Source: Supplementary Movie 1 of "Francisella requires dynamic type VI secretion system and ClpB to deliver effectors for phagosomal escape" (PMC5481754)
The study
The authors film fluorescently tagged Francisella novicida to study its type VI secretion system (T6SS), a machine that delivers proteins into host cells, and delete individual genes to test what each contributes.

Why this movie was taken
To compare the T6SS sheath in the parental strain and in deletion mutants. All strains are F. novicida U112 carrying IglA-sfGFP (green); IglA is a sheath protein, the homologue of TssB. The strains are wild type, ΔpdpE, ΔanmK, ΔpdpC, ΔpdpD, ΔpdpD/anmK, ΔpdpC/pdpD, ΔpdpC/pdpD/anmK (genes of the Francisella pathogenicity island) and ΔclpB (a general-purpose unfoldase). Bacteria lie on agarose pads at 37 °C, without host cells. Phase contrast (grey) is merged with GFP. Two series per strain are shown one after another; the label gives a number (apparently series 1 or 2) and the strain, with 'd' meaning deletion. Each series lasts about 5 min, one frame every 3 s, and the clock restarts with each. Field 39 x 26 µm; playback 10 frames per second.

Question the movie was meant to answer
Where is the IglA-sfGFP signal in the bacteria, how does it change over time, and does this differ between strains?

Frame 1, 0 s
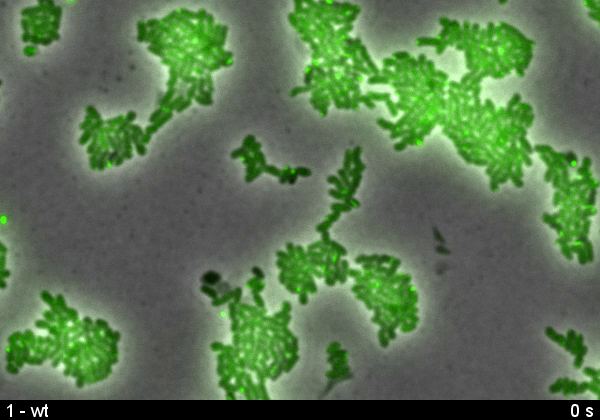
Each wild-type bacterium here carries the parts of a T6SS, a contractile injection machine that Francisella needs to escape the macrophage phagosome. In T6SSs generally, a membrane-anchored baseplate starts a sheath that polymerises into the cytoplasm around an inner tube. The sheath then contracts within milliseconds, driving tube, tip and effectors outward, and an unfoldase recycles the spent sheath. In Francisella, IglA and IglB build the sheath. The genome lacks ClpV, the usual recycling unfoldase, so ClpB is a candidate substitute. The other deletions ask whether the pdp and anmK products are needed to build or fire the machine, or are perhaps delivered cargo.

With no host cells present, most of the short rods, packed in microcolonies, hold IglA-sfGFP diffusely through the cytoplasm, which fits a pool of unassembled subunits. The stronger glow in crowded colony centres may be partly light from neighbours. A minority of cells concentrate IglA into a bright spot or short streak, several apparently near a pole or cell edge; these are probably assembled sheaths, extended or contracted. A single frame cannot separate working sheaths from inert aggregates; growth, sudden shortening and fading would. A few dark bodies with little signal are probably dead or damaged cells.

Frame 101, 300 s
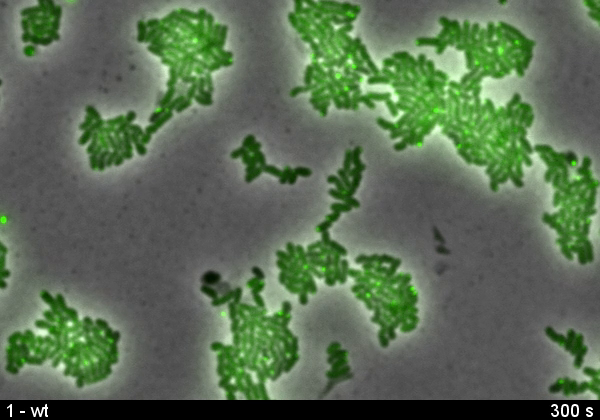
Wild-type bacteria build, shorten and dismantle IglA structures within minutes, so many of the foci are probably working T6SS sheaths rather than inert clumps. In the thin chain of cells, one bacterium starts with a short streak of IglA-sfGFP, holds a more compact spot at 48 s, and has lost it by 96 s. A neighbour in the chain shows the whole cycle: a focus appears at its edge by 24 s, grows into a streak about 0.6 µm long by 120 s, is abruptly shorter and brighter at 132 s, then fades until about 220 s. This is the order expected if a sheath polymerises over tens of seconds, contracts all at once and is then taken apart gradually. Another cell, at the base of the chain, also grows a streak that is compact by 132 s and still has its spot at 300 s. Turnover without host cells suggests that host contact is not strictly needed for assembly.

A few foci, such as one on the lower edge of the large colony, last all 5 min and may be aggregates or stalled sheaths. The cells barely grow, and the diffuse IglA pool dims across nearly all of them, probably from photobleaching rather than subunit consumption.

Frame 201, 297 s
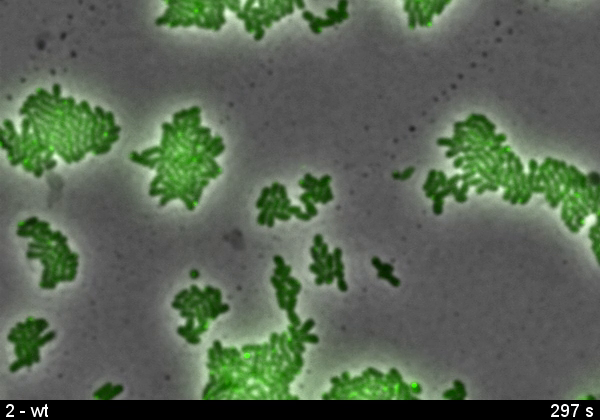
In this second wild-type field, bacteria again assemble and dismantle IglA structures within a minute or two, so the turnover in the first series was not peculiar to one field. In the small isolated cluster, a cell on the outer edge concentrates IglA-sfGFP into a bright spot by 93 s, which is much fainter by 153 s. A cell in the large neighbouring colony shows a focus at 153 s that was absent at 93 s and is gone by 201 s. These lifetimes fit sheath assembly followed by contraction and disassembly, though samples 48 s apart do not resolve those steps.

Other structures behave differently: a very bright focus at the edge of the lower colony stays in place from 45 to 297 s, probably an aggregate or stalled sheath. Most cells show only diffuse IglA at any moment, suggesting that assembly is occasional and not synchronised between neighbours. This gives the baseline for judging the mutants.

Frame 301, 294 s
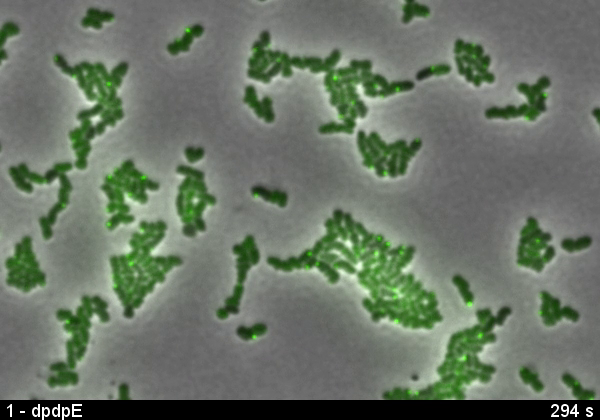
Without PdpE, the bacteria still build IglA sheaths and take them apart, so PdpE is not needed for either step. In the small cluster at the right, a cell beside a dark neighbour holds an elongated streak of IglA-sfGFP at 42 s and a compact spot by 90 s, which weakens by 198 s and is essentially gone by 294 s. This again fits an extended sheath that contracts and is then dismantled, although the contraction itself falls between samples. In the cluster below, a cell gains an edge focus between 42 and 90 s that then slowly fades.

Other foci last throughout, including one at the pole of a lone rod, and could be stalled sheaths or aggregates. Foci look at least as common as in wild type, but colony sizes differ and I have not counted them. PdpE may therefore be cargo or an accessory protein; sheath dynamics alone cannot show whether effectors are delivered.

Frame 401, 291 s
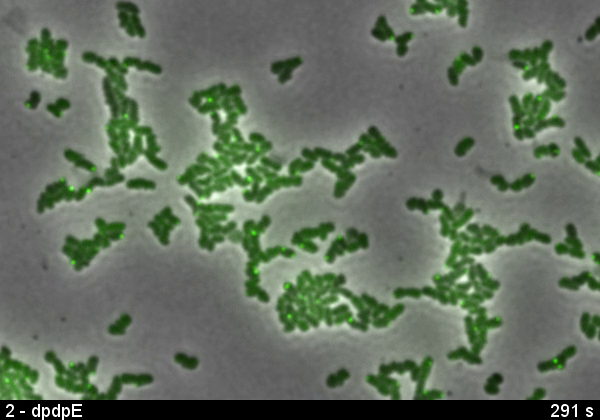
Cells lacking PdpE again assemble IglA sheaths and dismantle some of them, so a second field supports the view that PdpE is dispensable for both. In the upper lobe of the large central colony, one bacterium holds a long streak of IglA-sfGFP at 39 s that has become a compact spot by 87 s, as expected if an extended sheath contracted. That spot is still there at 291 s, whereas a focus in the downward branch of the neighbouring chain weakens by 87 s and is gone by 147 s. If the compact spot is a contracted sheath, its removal can evidently take more than three minutes. Some of the long-lived foci I earlier called aggregates or stalled sheaths could therefore be spent sheaths awaiting disassembly.

Assembly also continues late: a cell on the edge of the rounded lower colony gains a focus by 195 s and keeps it to the end. Nothing here clearly separates ΔpdpE from wild type, though I have not counted foci.

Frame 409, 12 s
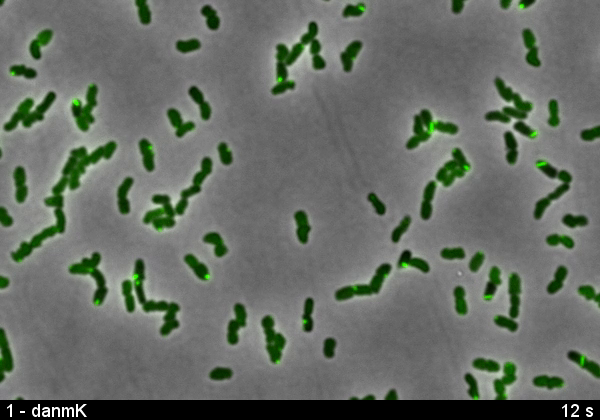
Bacteria lacking AnmK still assemble IglA sheaths, so this gene, whose name implies a kinase for recycled cell-wall sugar, is not needed to build them. Several cells hold thin IglA-sfGFP streaks that cross much of the cell's width, as expected of extended sheaths, including one at the end of a bent chain on the right.

Some of these cells also have an unusually dark cytoplasm, probably because a large sheath has drawn much of the soluble IglA into one polymer. Uneven expression or cell damage could contribute.

The machinery is active within 12 s. In the upper cell of an L-shaped chain, a streak shortens to a compact spot at the cell edge, consistent with contraction. In a nearby cluster, a cell gains an edge focus, which suggests new assembly. The cells are sparser here, making streaks easier to see, so I would not yet infer more assembly than in wild type.

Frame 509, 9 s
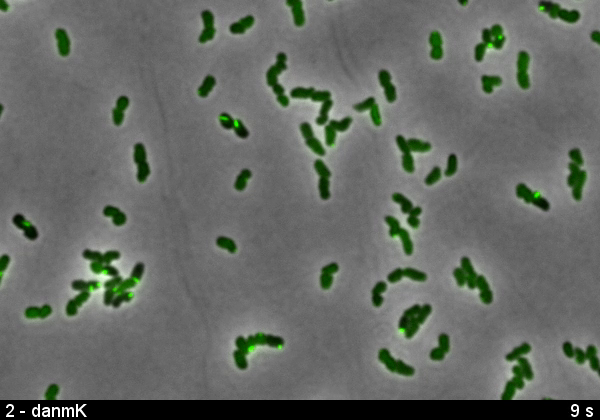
Bacteria lacking AnmK take sheaths apart and return IglA to the cytoplasm, so AnmK is needed for neither assembly nor disassembly. In a lone short rod left of centre, a small IglA focus already present at 12 s grows into a bright structure at the cell's edge by 60 s while the cytoplasm darkens. It is a streak at 96 s, a compact spot at 108 s, and gone by about 165 s as the cytoplasm glows again. The rod's total IglA signal, compared with the rest of the field, stays nearly constant throughout, so subunits most likely move between cytoplasm and sheath rather than being lost and made anew. This supports sheath growth as the cause of darkening.

A nearby curved rod repeats the trade. It assembles by 108 s, its cytoplasm loses about a third of its relative signal by 144 s, and by 216 s the focus has shrunk and most of that signal has returned. It then gains a focus near mid-cell by 228 s, perhaps in the other daughter, and the cytoplasm darkens again. Some polar foci persist throughout. The second ΔanmK field, at 9 s, already has streaks in darkened cells, matching the first.

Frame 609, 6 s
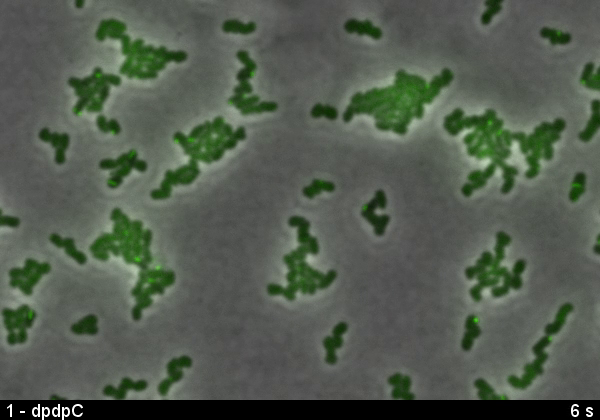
ΔanmK bacteria in this second field run the full sheath cycle at different times in different cells, confirming that AnmK is dispensable for assembly and disassembly. A lone rod above the bright pair, diffuse at 9 s, gathers IglA-sfGFP into a streak by 57 s while its cytoplasm darkens. It holds a compact polar spot by 105 s, consistent with contraction. That spot then dims steadily to under half its peak by 297 s without vanishing, while the cytoplasm recovers, as expected of a contracted sheath being removed piece by piece. In the Y-shaped group near the centre, a cell gains an edge focus by 57 s and loses it by 213 s as its diffuse IglA partly returns, again suggesting recycling. Other cells begin only by 213 or 261 s, so assembly continues throughout, apparently without coordination between neighbours.

The first ΔpdpC frame, at 6 s, shows foci and short streaks, one spanning a lone rod at the right. PdpC is therefore probably not needed to start sheaths, but whether these contract and turn over remains to be seen. Crowding and glow prevent comparing their brightness or number with ΔanmK.

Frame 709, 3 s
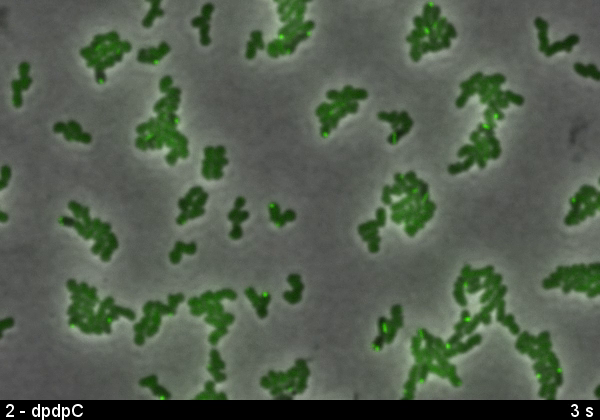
Bacteria lacking PdpC complete the whole sheath cycle, so PdpC is probably not a structural part needed to build the sheath, contract it or take it apart. The lone rod at the right, whose IglA-sfGFP streak spanned the cell at 6 s, still holds a streak at 54 s. By 102 s this has become a compact spot, as expected after contraction. It is weaker by 150 s and nearly gone by 210 s, while the cytoplasm regains an even glow, consistent with recycled subunits.

New assembly continues alongside. At the tip of the lower branch of the large right-hand colony, a cell darkens as it gathers IglA at its pole by 150 s, and its neighbour gains a streak by 210 s that is more compact by 258 s.

The second ΔpdpC field opens with streaks in darkened cells and many edge foci, matching the first. In other work, PdpC matters for virulence inside host cells, which would fit a delivered effector, but delivery is not visible here.

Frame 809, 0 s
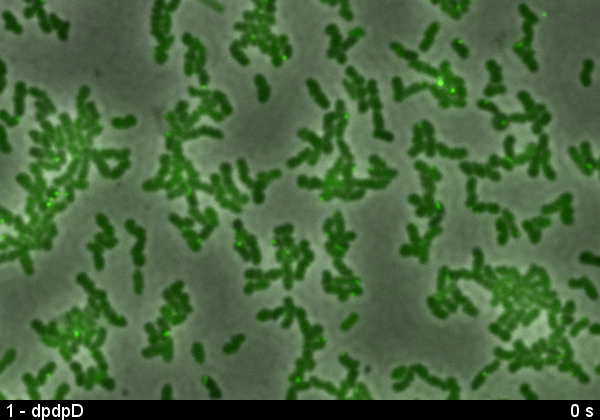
ΔpdpC bacteria repeat the full sheath cycle in this second field, strengthening the view that PdpC is dispensable for assembly, contraction and disassembly. In the small group beside the X-shaped colony, a cell's IglA-sfGFP streak at 3 s is a compact spot by 51 s, as expected after contraction, then weakens by 99 s and is largely gone by 159 s. On the left side of the ring-shaped colony, another cell starts a focus at one pole at about 39 s, holds a streak at 87 s and a compact spot in a darkened cytoplasm by 99 s. That spot dims after 159 s and is gone by 207 s as the cytoplasm brightens again, consistent with recycled subunits.

Neighbours keep their own timing: in the small V-shaped cluster, one cell's streak is compact by 63 s, whereas a streak in the other arm grows only after about 135 s, is longest at 171 s and has shortened by 183 s. Both spots then last to the end, so here removal takes longer than growth.

The first ΔpdpD frame already shows foci and a short streak in a darkened cell, so PdpD is probably not needed to start sheaths. Obvious streaks seem scarce, but crowding and stronger background glow prevent a fair comparison, and turnover remains untested.

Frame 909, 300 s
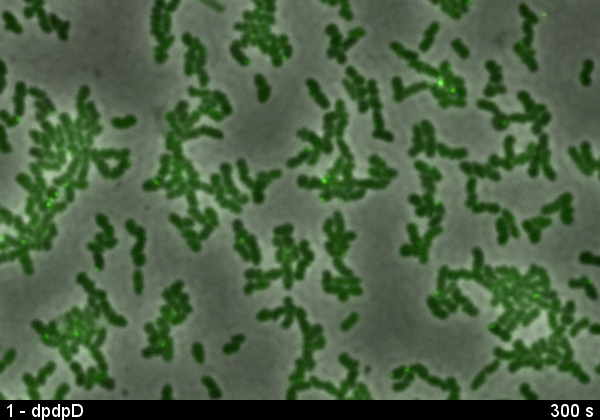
Bacteria lacking PdpD build IglA sheaths and take them apart, so PdpD is probably not a structural part needed for either step, which settles the turnover question left open at 0 s. Near the lower edge, a lone darkened rod has an IglA-sfGFP focus at one end that stays bright to about 60 s, then shrinks and is gone by about 200 s. Its cytoplasm is evenly bright again at 300 s despite bleaching elsewhere, and its total signal relative to the field hardly changes, consistent with recycled subunits.

Assembly continues too. The lowest cell of a short zigzag chain gathers IglA at its free pole from about 110 s and darkens. Its focus lengthens into a streak about 0.6 µm long at 156 s and is shorter and brighter at 168 s, as expected of contraction; the spot then dims slowly but survives to 300 s. A cell in the central colony gains a focus by 204 s and keeps it. PdpD is therefore probably dispensable for contraction as well.

The brightest focus and a row in the left colony persist throughout, as in other strains. If PdpD is an effector, its delivery would be invisible here.

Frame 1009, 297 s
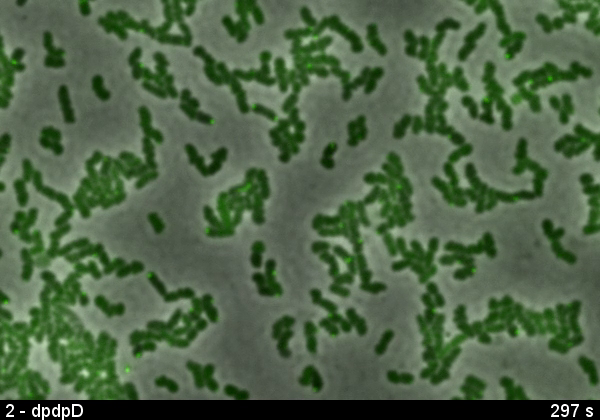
ΔpdpD bacteria in this second field again go through what looks like the whole sheath cycle. In the isolated pair of cells near the centre, a streak of IglA-sfGFP lies across a darkened cell at 45 and 93 s. It is a compact spot by 153 s, as expected after contraction, and has faded almost completely by 249 s. By 297 s the upper cell shows a focus, so the pair assembles again soon after clearing a sheath.

At the left edge of the colony to the right, a darkened cell with a bright focus at 45 s retains only a weak one at 93 s. By 153 s the focus is gone and the cytoplasm glows evenly, consistent with recycled subunits. Removal is not always that quick: a focus at the tip of a short chain, a streak at 153 s and compact by 165 s, remains at 297 s. PdpD therefore seems dispensable for sheath dynamics, though effector delivery remains untested.

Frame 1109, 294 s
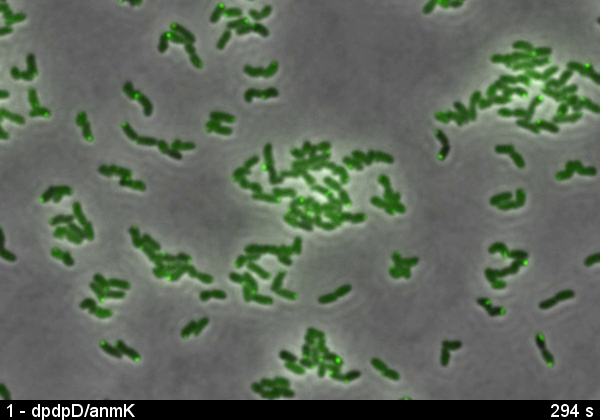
Bacteria lacking both PdpD and AnmK still run what looks like the whole sheath cycle, so the two proteins are not covering for each other in assembly, contraction or disassembly. In the two-cell chain beside the lower colony, a streak of IglA-sfGFP lies across one darkened cell at 42 s. It is a compact spot by 90 s, as expected after contraction, then fades gradually until it is almost gone at 294 s, with the cytoplasm evenly lit again. The cell projecting from the right edge of the central colony likewise loses its polar focus by 246 s and its darkened cytoplasm refills, consistent with recycled subunits.

Assembly continues late. Near the lower right, both cells of an isolated pair are diffuse at 138 s but darkened with foci by 294 s, possibly sisters sharing a similar state, or coincidence. A bright focus at the lower colony's edge, present by 90 s, lasts to the end, so removal again varies widely between cells.

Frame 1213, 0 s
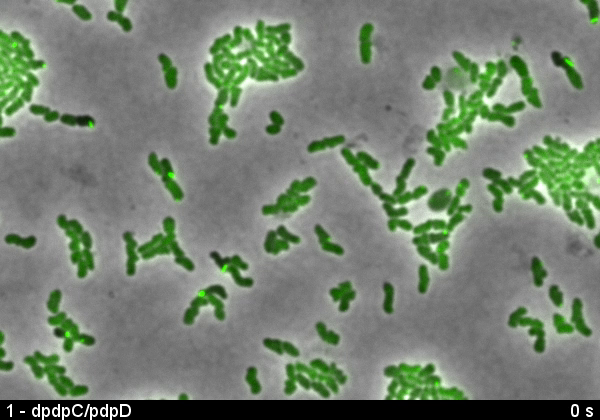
ΔpdpD/anmK bacteria assemble and clear IglA sheaths in this second field too, so losing PdpD and AnmK together still leaves a working cycle. In the small group of short cells and pairs at the right, one cell's edge focus and another's polar focus, both clear at 39 s, fade gradually and are nearly gone by 255 s. Meanwhile a neighbouring cell, diffuse at 99 s, gains a polar focus by 195 s that is bright in a darkened cytoplasm by 255 s, as expected if subunits are drawn into a new sheath. In the central chain, a short bright streak at 39 s is compact by 99 s, consistent with contraction. The cell at that chain's free tip shows it more fully: a focus appears by 15 s, reaches about 0.6 µm by 75 s, and is shorter and much brighter at 87 s. At the tip of a four-cell chain, a focus absent at 3 s forms by about 50 s and has nearly faded by 291 s.

The first ΔpdpC/pdpD frame already shows IglA-sfGFP streaks in strongly darkened cells, so sheaths probably start without both proteins; turnover is untested. Most cells are diffuse, but one frame cannot establish rarer assembly. Two swollen, rounded bodies are probably damaged cells, not evidence of T6SS attack.

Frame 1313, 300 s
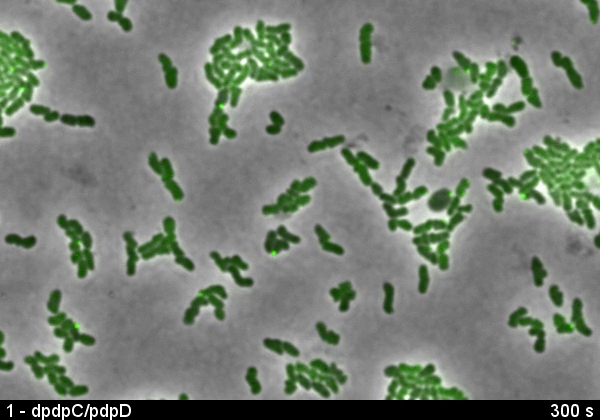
Bacteria lacking both PdpC and PdpD build, apparently contract and dismantle IglA sheaths, which settles the turnover question left open at 0 s: the two proteins do not cover for each other in this cycle. In the lone chain near the upper right corner, a streak of IglA-sfGFP in a darkened cell becomes a compact spot by 48 s, as expected after contraction. The spot then shrinks slowly and is essentially gone by 252 s. The cytoplasm refills while most other cells dim, consistent with subunits returning to the soluble pool. The dark end cell of the chain beside the left colony clears its polar focus sooner, by about 156 s, and also refills.

Assembly continues meanwhile. A cell near the right-hand colony gains a focus by 96 s, and one in a small central cluster darkens as an edge focus forms by 48 s; both foci last to 300 s. If PdpC and PdpD are effectors, the machine apparently cycles without either cargo, though delivery remains untested.

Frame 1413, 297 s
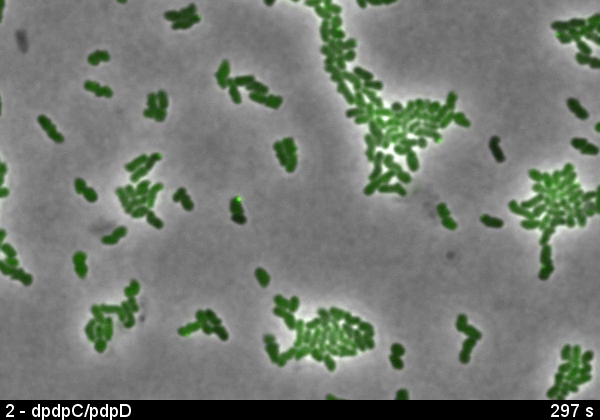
ΔpdpC/pdpD bacteria repeat the sheath cycle in this second field, so the first series was not a peculiarity of one field. In the stalk below the right-hand colony, a streak of IglA-sfGFP at 45 s, in a strongly darkened cell, has become a compact spot by 93 s, as expected after contraction. The spot shrinks through 141 and 201 s and is gone by 249 s, while the cytoplasm refills, consistent with recycled subunits. A focus in the nearby isolated pair clears sooner, by about 141 s.

New assembly is visible in the lone pair near the centre, where the upper cell darkens as a bright polar focus forms by 141 s; that focus lasts to 297 s. Few other bright foci remain by then, perhaps because fewer sheaths are forming, but bleaching also reduces what can be seen.

One lone rod near the large colony stays dark without an obvious focus throughout, so a dark cytoplasm alone does not prove that a sheath has formed; low expression is another possibility.

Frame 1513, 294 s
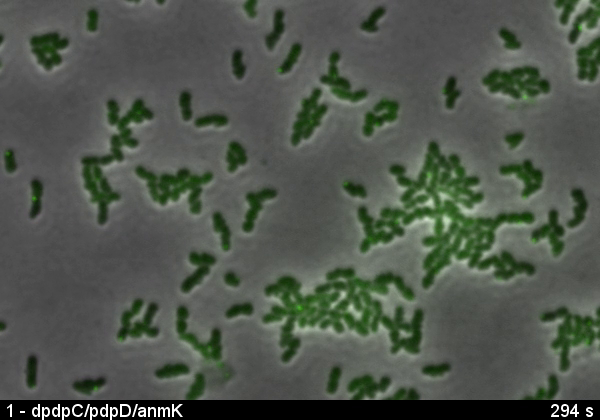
Bacteria lacking PdpC, PdpD and AnmK together still assemble and clear IglA sheaths, so these proteins do not cover for one another in either step. In the isolated pair just right of the star-shaped colony's tip, a bright IglA-sfGFP focus at 42 and 90 s is gone by 150 s. A cell in the colony's right arm keeps its focus longer, from 42 to 198 s, then loses it by 294 s. At the end of the left lobe, another cell gains a focus by 150 s that has largely faded by 246 s, covering appearance and removal.

Contraction also looks intact. Near the star's tip, a focus that appears at 78 s lengthens into a dim streak by 114 s and is a compact spot almost twice as bright at 126 s, as expected if the same subunits pack into a shorter sheath. In a small cell group at the field's edge, a streak present to 42 s is compact by 54 s and then dims slowly.

Assembly continues late: in a lone chain near the left edge, a cell diffuse at 234 s holds a focus in a darkened cytoplasm by 294 s. A focus in the pair left of the colony, present by 150 s, survives to the end. If all three are effectors or accessories, the machine probably cycles without them, but delivery remains untested.

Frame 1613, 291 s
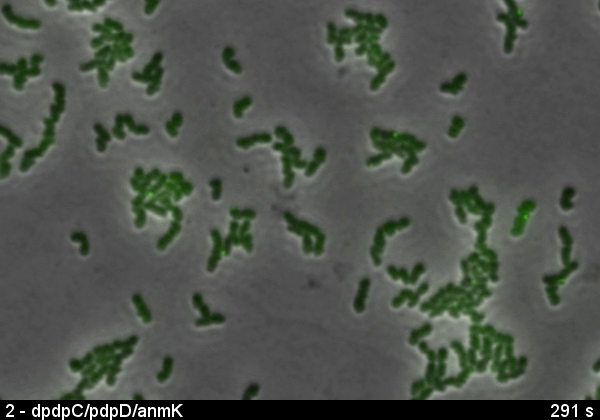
Bacteria lacking PdpC, PdpD and AnmK again assemble IglA sheaths and clear them in this second field, so the turnover seen in the first series is reproducible. In the large right-hand colony, a cell at the narrow neck holds a bright IglA-sfGFP focus at 39 and 87 s that fades through 135 and 195 s and is gone by 291 s. A cell on that colony's outer edge covers both phases: its focus is absent at 39 s, present by 87 s, weaker at 195 s and lost by the end. The gradual fading fits piecemeal removal of contracted sheaths, with bleaching adding to it.

Assembly continues meanwhile: the compact upper-right colony gains foci by about 123 and 147 s, and a cell in the branched chain near the top starts one at about 240 s that is bright by 291 s. In a long curved chain, a focus present by 99 s stretches into a short streak by 135 s and is more compact and brighter at 147 s, so contraction probably survives the loss of all three proteins. One isolated pair is much brighter than all other cells, probably from higher IglA levels, yet still forms discrete foci.

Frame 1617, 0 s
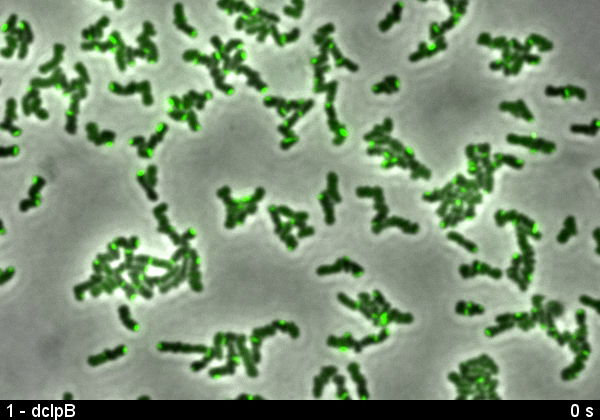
Without ClpB, about half of the bacteria hold IglA-sfGFP in bright foci, against roughly one cell in five to seven at the start of the wild-type, ΔpdpE and ΔanmK series. The foci mostly sit at poles or cell edges, often in darkened cytoplasm, as in the isolated zigzag chains, suggesting that much of those cells' soluble pool is locked into them. ClpB is therefore not needed to start structures. If it is the unfoldase that recycles spent sheaths, contracted sheaths would pile up like this, leaving fewer subunits for new ones. The lowest part of one zigzag chain still has a short streak, possibly an extended sheath.

A single frame shows accumulation, not its cause. Faster assembly or higher IglA levels could contribute, and because ClpB generally dissolves protein aggregates, some foci could be misfolded IglA; other work on this strain reports both assembled sheaths and aggregates (PMC8208517). In the study's companion film, cells lacking both ClpB and the membrane component PdpB also hold bright foci, but only about a quarter as many for the same area of cells, so most foci here probably need a working assembly site. Blocked recycling predicts foci that persist and dark cytoplasm that does not refill.

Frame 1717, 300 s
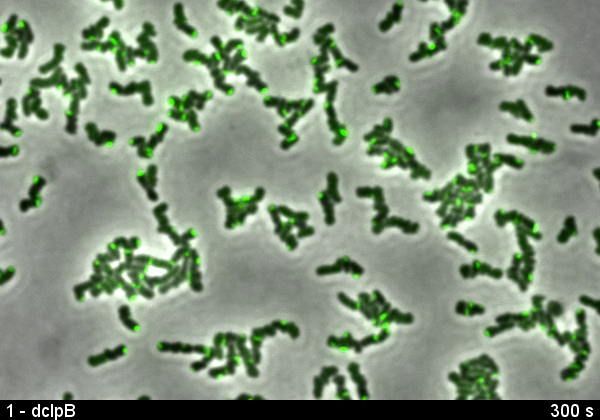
Without ClpB, bacteria go on building and apparently contracting IglA sheaths but do not take them apart, as blocked recycling predicts. Foci in the zigzag chain, the neighbouring small clusters and the lone rods stay in the same places from 0 to 300 s, and about 99% of those bright at the start keep more than half their brightness; in the other strains between none and about 60% do. I see no convincing clearance. Bleaching cannot explain the difference, because those strains bleached too.

At least a dozen new structures join the old ones. In one compact cluster a streak grows from about 24 s, reaches about 0.75 µm and is a short spot by 108 s. At the lower end of the curved chain, a focus starting near 108 s becomes a streak by 168 s that is shorter and much brighter at 192 s, and the dense colony repeats this with shortening at 216 s. Growth takes about a minute and shortening under 12 s, much as in strains that have ClpB, but the resulting spots hold their brightness to the end.

ClpB therefore seems necessary for disassembly, not for assembly or contraction, probably extracting IglA from contracted sheaths as ClpV does elsewhere; other work places ClpB on contracted sheaths (PMC7182274). Cells that still have diffuse IglA can fire, but each firing probably spends subunits for good. The short streak in the zigzag chain keeps its shape throughout, so it is more likely spent or stalled, and some static foci may be aggregates.

